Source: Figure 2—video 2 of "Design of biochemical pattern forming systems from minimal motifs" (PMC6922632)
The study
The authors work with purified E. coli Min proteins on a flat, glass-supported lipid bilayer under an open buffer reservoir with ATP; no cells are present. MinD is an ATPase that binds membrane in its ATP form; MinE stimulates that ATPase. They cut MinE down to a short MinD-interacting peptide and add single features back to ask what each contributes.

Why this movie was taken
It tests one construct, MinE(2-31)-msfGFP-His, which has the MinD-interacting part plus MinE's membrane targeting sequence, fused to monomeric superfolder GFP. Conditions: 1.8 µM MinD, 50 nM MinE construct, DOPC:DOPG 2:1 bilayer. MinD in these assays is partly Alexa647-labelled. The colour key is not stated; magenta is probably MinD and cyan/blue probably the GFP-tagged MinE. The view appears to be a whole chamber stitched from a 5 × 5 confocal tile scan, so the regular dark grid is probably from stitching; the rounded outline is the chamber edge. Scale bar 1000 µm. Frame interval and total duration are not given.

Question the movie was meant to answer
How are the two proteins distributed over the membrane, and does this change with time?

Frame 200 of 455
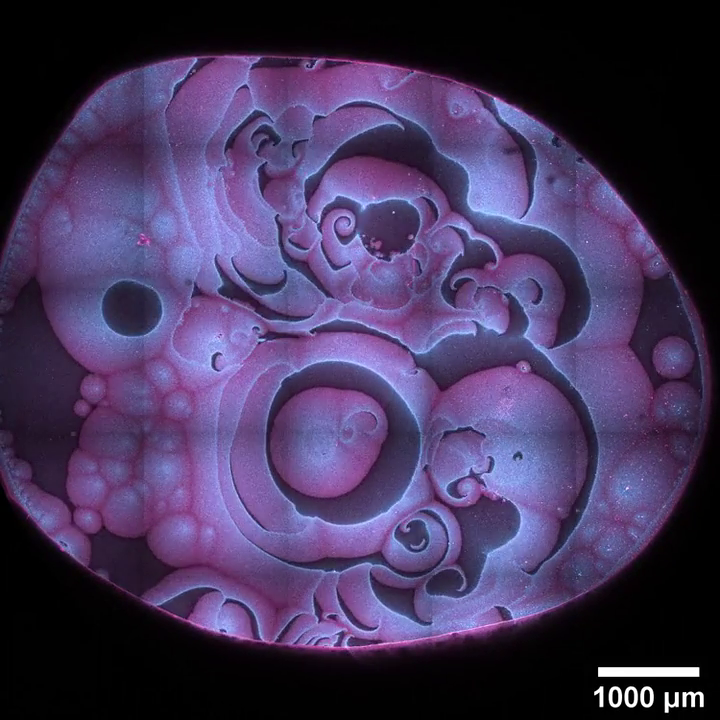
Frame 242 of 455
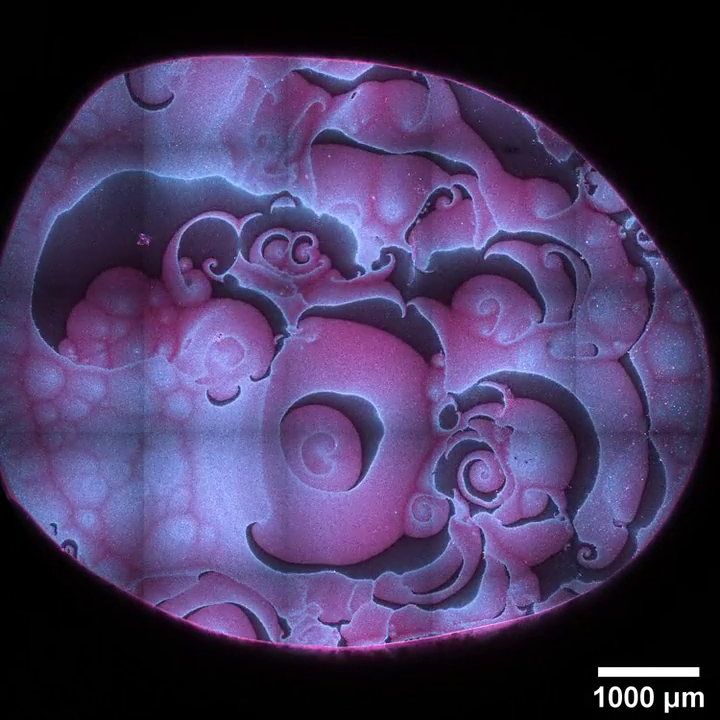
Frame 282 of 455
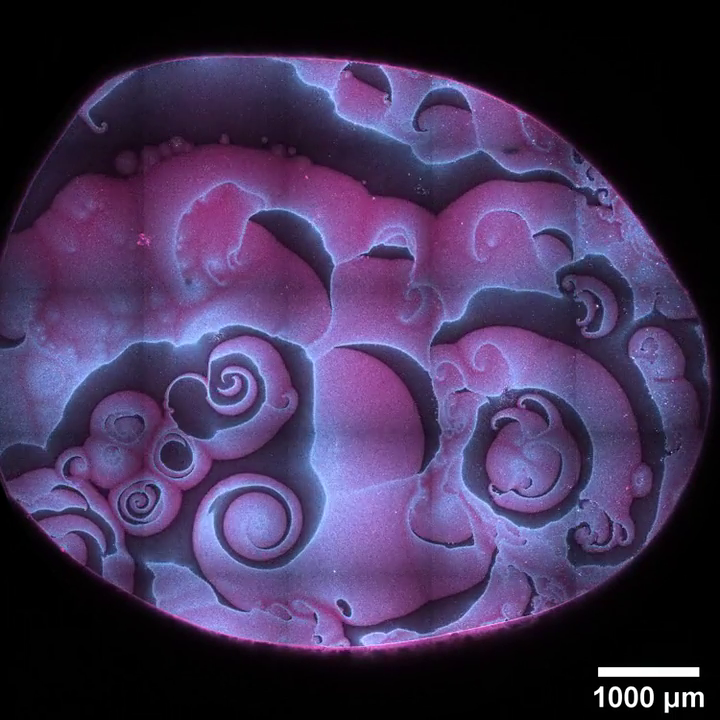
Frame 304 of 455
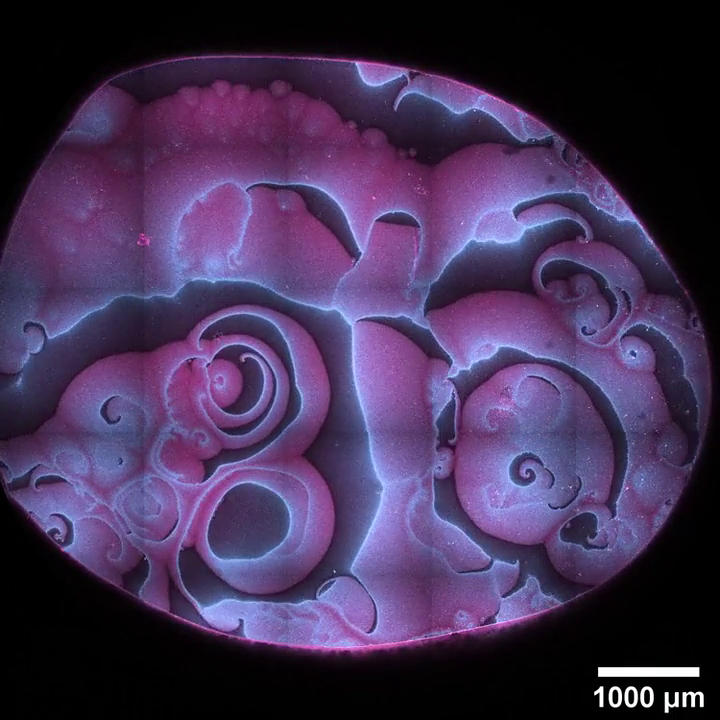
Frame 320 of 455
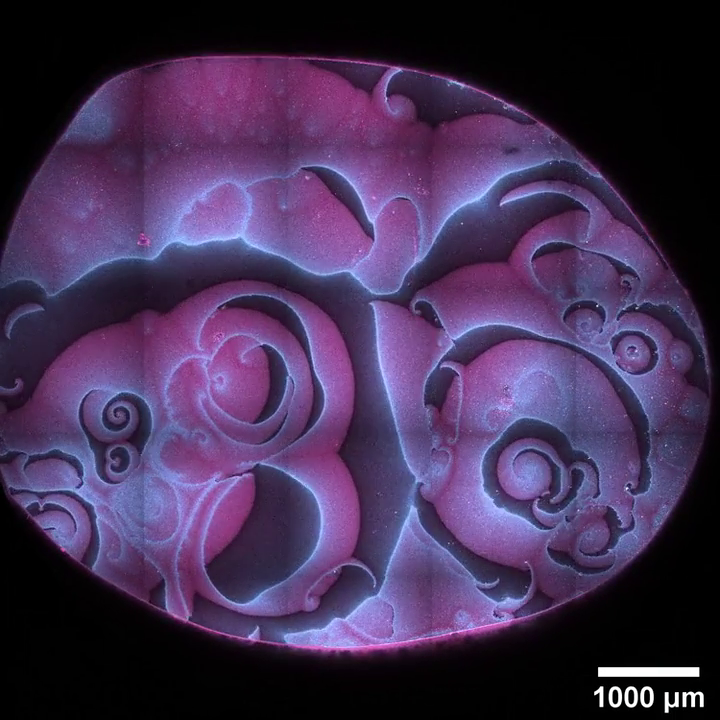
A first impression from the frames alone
Healed gaps leave long-lived MinE-rich ghost outlines and sharp composition steps inside a continuous protein layer. Frames: when a release front stalls and MinD refills the gap, the front's probable MinE rim stays as a stationary line. A lens of MinD-rich layer beside the first target keeps a sharp border with older layer from about 195 to beyond 242. A spiral-shaped ghost in the target's core is readable from about 233 to 259, faintly at 272. Inference: peptide in a filled layer moves or exchanges too slowly to blur these marks over tens of frames, so the layer keeps a spatial record of past fronts. MinE's membrane targeting sequence, or trapping by dense MinD, could cause this. The record may bias where the layer next releases.

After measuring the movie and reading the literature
Refilled gaps can leave lasting protein outlines
In one movie of purified Min proteins, 105 of 262 places where a gap edge stopped kept a green, peptide-rich line after the gap refilled, and most of these lines faded only slowly while the layer around them kept gaining green signal.

What cannot be tested comes first. There is one movie, no stated frame interval, no bleaching recovery and no peptide without the targeting sequence. The cause of the lines is therefore inferred.

MinD coats the membrane, gathers MinE peptide and is released at fronts with a bright peptide rim. Sometimes a gap refills before its front has moved on. The finding says the stopped front stays as a peptide-rich line and that neighbouring layers keep sharp borders. That is right, for a minority of stopped edges. Kymographs show moving edges that halt and continue as vertical lines. In a count not limited to hand-picked examples, 105 of 262 stopped segments left a clear line; 92 of the 105 kept over half of their excess between 4 and 11 time points. Nearly all frames are doubled, so durations in frames must be halved. The typical stopped edge loses most of its rim within three time points, and two of six hand-picked lines vanished.

Why do clear lines last? Away from edges, MinD signal is flat with layer age while peptide signal nearly doubles. In the 105 clear segments the line's own signal fell in none; it rose by a median 1.32 units per time point against 1.57 beside it. So contrast shrinks mainly because the surroundings catch up. But the line gained less than its surroundings in 93 of 105, and loading depended on content in most time windows. My first idea, that peptide simply adds everywhere at one rate, is too simple. Some of the excess relaxes. Lines on fuller layers did not fade measurably faster.

Widths allow lateral spread of about 1-9 µm² per time point in four lines; two were unusable. At an assumed minute per time point this is not below the value in the authors' model. Unusual immobility is thus not needed, though not excluded. Clear lines also carry a small red excess, so slightly denser MinD or colour bleed remains open.

Does the record steer later release? Not shown. Twenty-two new holes had high peptide four time points earlier, but not significantly eight earlier, when fine structure was slightly below chance. Front advance was barely predicted.

The source figures and passages opened, including the titration supplement, do not describe the lines. That MinE lingers and accumulates in MinD-rich zones is known. What is left is a modest new case: a line that outlives its front in a refilled layer. Bleaching on and beside a line, and the interval in the deposited raw data, would decide more.

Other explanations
1. Anchoring by the targeting sequence as the needed cause (about 20%): untested, no comparison without it. For: the paper argues the sequence slows MinE detachment. Against: ordinary slow membrane diffusion suffices for the width data.
2. Line held by locally denser MinD (about 15%, raised). For: R excess 4.5-10.9 at the four longer-lasting lines and gone where lines vanished; 3.9 to 3.7 in the 105 segments. Against: about 0 after 3 tp over all stalled pixels, and colour bleed could produce it.
3. Fast exchange with solution hidden by local rebinding (about 15%, may coexist): bounded by the spread, otherwise untested without FRAP.
4. Altered bilayer at the lines (under 5%): lines arise where moving edges stop and are lost by eye when a later front passes.
5. Stitching, doubling or compression artefact (under 2%): control lines in the same chamber show little; lines match earlier edges.
6. The record steers the next release (about 15%): not shown. For: 22 strict new holes had median same-age rank 0.86 for G 4 tp before opening (p=7e-6; fine-structure 0.74, p=0.004). Against: 8 tp before (20 holes), G rank 0.59, p=0.11, with fine-structure rank 0.33 and R rank 0.35, both below chance (p=0.048). Front advance mean AUC 0.55, below 0.5 in several late windows.

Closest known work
Nearest opened: PMC6803595 (review, passages read): MinE lingers or rapidly rebinds and accumulates in MinD-rich regions before release, citing Loose 2011 (not opened). Left as new: the residue of a stopped front stays as a line in a refilled layer, 105 of 262 segments in one movie.
PMC6922632 (source, passages read): same construct and movie; slower detachment and recombination; ghosts not described in what I read.
PMC3854456 (passages read): persistent-MinE model; larger membrane diffusion broadens patterns, smaller changes little.
PMC5473585 (passages read): targeting-sequence mutants and lingering; no stored outlines in passages read.
PMC9883515, PMC8155659, PMC6158289: search results only, not opened.

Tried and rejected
Purely additive loading: rejected as a general rule; lines gained less than flanks in 93 of 105 segments and loading depended on content in most windows. 'Fuller layers erase lines faster': not supported, rho -0.09, p=0.38. 'No MinD excess at lines': not supported for the clear lines. First hole detector gave 2,766 events, mostly front fragments (G rank 0.78 from frame 150 on, 0.43 before); replaced by a strict one with 22. Front-advance prediction: mean AUC 0.55. Two-width fits gave undefined errors; shared-width fits used, but two of six widths hit the limit and control width slopes also scattered. Movie 3 automatic test: no usable pixels. Literature searches for front memory found no match.

